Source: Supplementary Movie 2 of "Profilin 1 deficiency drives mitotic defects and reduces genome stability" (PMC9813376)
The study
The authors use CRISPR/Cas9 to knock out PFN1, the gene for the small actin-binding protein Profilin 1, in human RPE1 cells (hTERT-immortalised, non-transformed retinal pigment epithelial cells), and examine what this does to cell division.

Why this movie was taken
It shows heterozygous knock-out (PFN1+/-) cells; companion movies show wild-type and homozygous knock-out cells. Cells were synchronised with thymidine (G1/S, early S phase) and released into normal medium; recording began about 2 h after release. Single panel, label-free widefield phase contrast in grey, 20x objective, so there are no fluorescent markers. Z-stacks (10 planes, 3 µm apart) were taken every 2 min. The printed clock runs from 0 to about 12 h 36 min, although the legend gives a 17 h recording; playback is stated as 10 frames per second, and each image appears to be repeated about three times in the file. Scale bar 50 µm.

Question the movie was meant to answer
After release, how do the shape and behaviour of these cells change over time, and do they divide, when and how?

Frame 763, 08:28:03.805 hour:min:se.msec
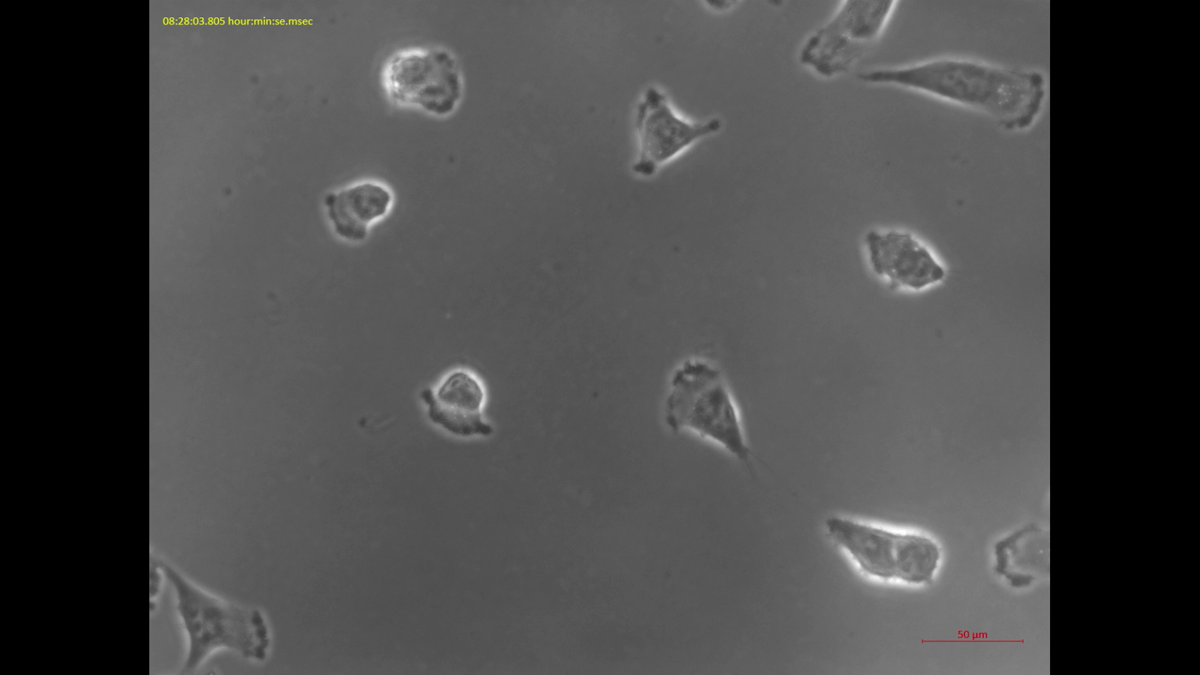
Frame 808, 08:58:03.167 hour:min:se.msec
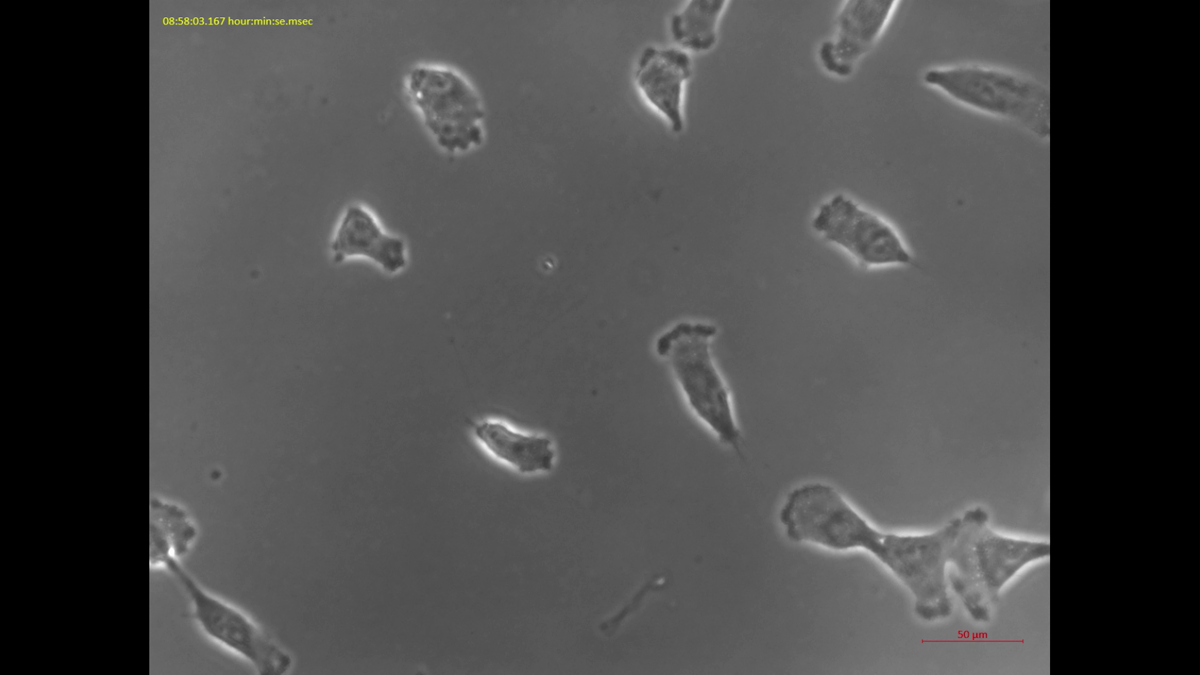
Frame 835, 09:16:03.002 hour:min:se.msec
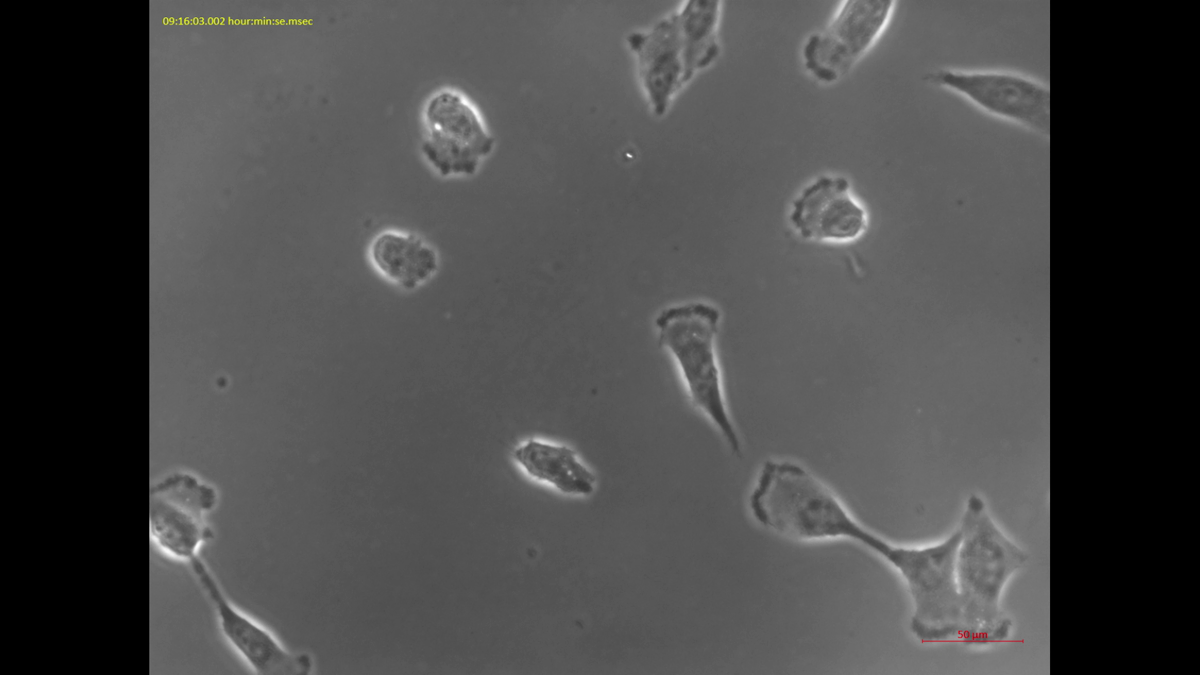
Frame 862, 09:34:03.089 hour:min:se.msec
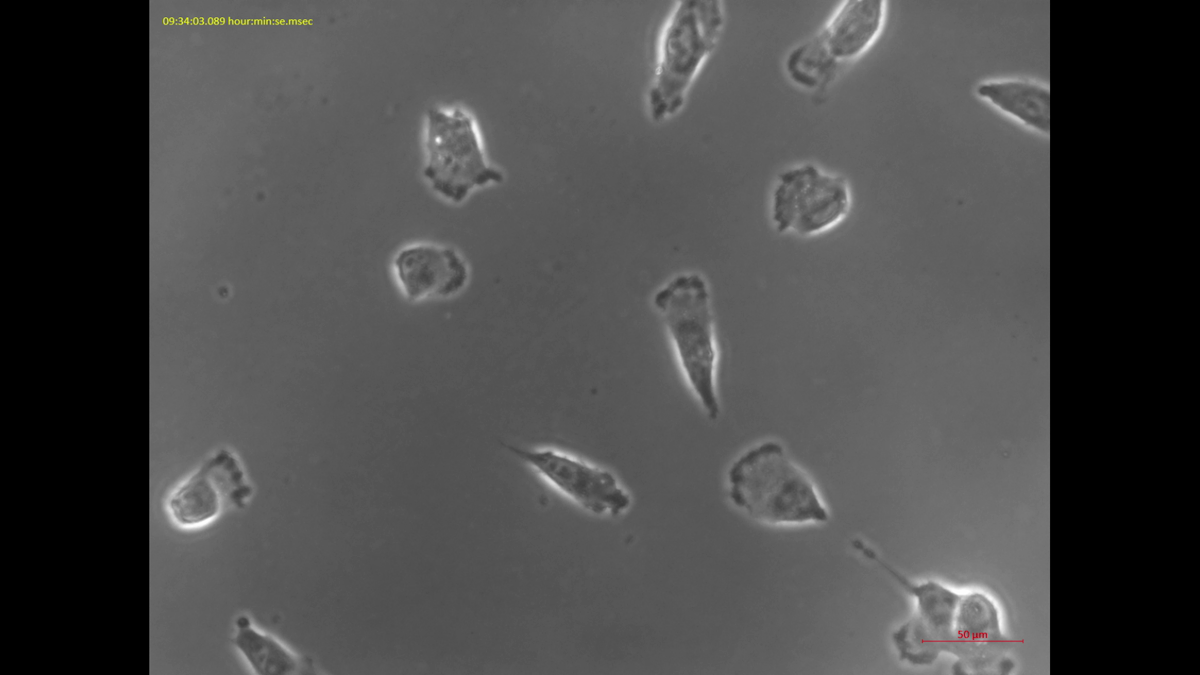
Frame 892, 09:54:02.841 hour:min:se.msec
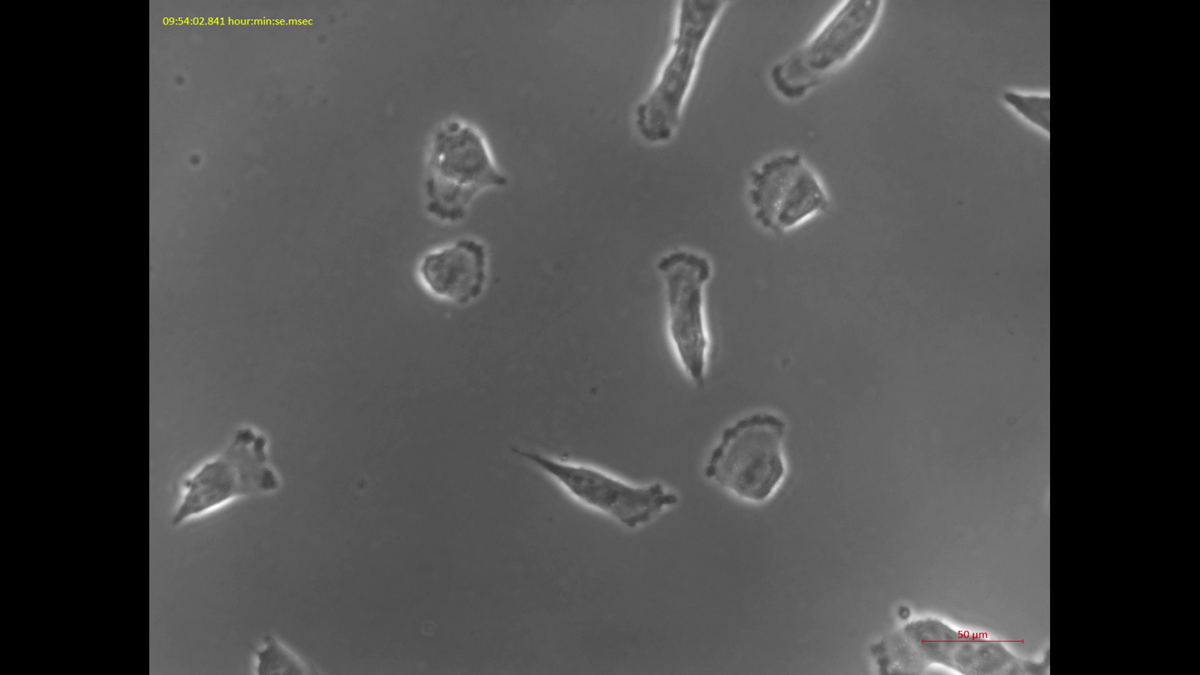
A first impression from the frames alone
Much of the late non-dividing central population may already have divided. Seen: the fan-shaped cell traces to the second division and the stick-slip cell to the first. The first division's other daughter joined the curved two-body mass, so it is probably either the lower polarised cell or a member of the overlapping pair. Cells in the late field are also generally smaller and more compact than the large flat cells at the start. Inference: the absence of furrows after 8:12 is partly expected if several watched cells are new G1 daughters, and small immigrants could also have divided outside the field. A count that pools these cells with undivided ones would overstate failure to divide, and the rise in haloed area could partly reflect this change in population.

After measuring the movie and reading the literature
Half the late "non-dividing" cells are new daughters
In one field of profilin-deficient cells, at least 4 of the 8 cells in the middle late in the movie had just divided or had divided hours earlier, so their lack of further division or their brief rounding cannot by itself be read as failed mitosis.

The question is whether the small cells that fail to divide late in this PFN1+/- movie are undivided founders or cells that had already divided. No cell-cycle reporter, wider field or wild-type lineage was available, so only ancestry in this one field could be tested.

The tracks support the reader's lineage. The first mitosis furrows at about 3:11; its daughters stay joined, stretch apart and separate by about 4:59. One becomes the stick-slip cell after a long contact with the second mother. The other overlaps with a cell from the top, and they part as an upper and a lower cell; I could not tell which is which. The second mother furrows at 8:14-8:22, and her left daughter is the fan-shaped cell.

The reader missed a probable third mitosis. At the top border a spread cell retracts, becomes a bright ringed sphere at about 2:05 and re-spreads with blebs; two small cells then stay linked by a strand until about 4:45-4:52. One of them is the partner in the overlap. The other probably becomes the mid-top cell. The furrow was off-image, so this is inferred.

At 8:24, 4 of 8 central cells are certainly post-mitotic, 5 with the border mitosis and 6 with the mid-top cell. Two of the certain four were being born at that moment; without them it is 2 of 6. Two immigrants are unknown, and one founder stayed undivided for about 9.5 h before leaving, so delay or failure does occur.

Other parts of the interpretation fail. Daughters have median areas of 1177-1777 um2, against 1566 for that founder and 1431-1687 for immigrants, and wild-type cells stay spread, so compactness does not mark daughters. Daughters have no more halo than the founder; immigrants have most.

Yet one certain daughter rounded with a halo at 5:56, and two probable daughters did so at 8:40-8:48. Their very bright area stayed below 800 pixels, against 2400-4565 in true mitoses. The paper's example of defective mitotic rounding (Supplementary Fig. 3c) looks similar, but I could not place it in this movie.

The paper reports 13% of PFN1+/- cells entering mitosis, while the legend describes completion after rounding. I found no counting rule for daughters, immigrants or leavers. Pooling would overstate failure, but I cannot show that the authors pooled. This field does not overturn their result; it is weak evidence for late failure unless ancestry is taken into account.

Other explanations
1. The late cells are mostly undivided and delayed in G2. Against: 4 of 8 trace to seen mitoses. For: N (1 of 1 founder followed for hours) stayed undivided; immigrants unknown. About 5% for these eight; open for the population.
2. Late cells are small because they are daughters. Against: N and immigrants are as small, WT daughters are not compact. Motility, low density or genotype explain compactness as well or better.
3. Daughters cause the halo rise. Came out against: their median halo equals N's, and the highest is in the unknown immigrants. More isolated cell edges is simpler.
4. The border event is a failed rounding of one cell beside a neighbour. About 15%; the furrow is off-field, but the strand between two small cells argues against it. If true, the count stays 4 of 8.

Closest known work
PMC9813376 (source; the only paper opened): same movie and same roundings, read as failed entry into mitosis; it has no lineage account that I found. Left as new: the lineage of these eight cells, the probable border mitosis, and haloed rounding in cells that had already divided. Not opened, abstract openings only from one search: PMC6414815 (detecting and tracking mitosis in phase contrast; method, not this case) and PMC13267767 (lineages after whole-genome duplication; other cells and question). With one search, absence of a closer paper is weak evidence. That daughters must be removed from a mitotic-entry denominator is a general principle.

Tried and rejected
Size as a marker of having divided (ranges overlap). Total haloed area as a measure of mitotic attempts or of daughters. First segmentation threshold (picked up uneven background). Telling A from P by nucleus after overlap (not resolved). Identity of the cell leaving the second top contact at 937 (swap with M possible). Bright-object counts in companions as true mitosis counts (thresholds differ by movie; some hits are debris). Nuclear count in Movie 5 as a repeat (16-20 throughout, uninformative). Matching the Supplementary Fig. 3c cell to this movie (no match by eye).

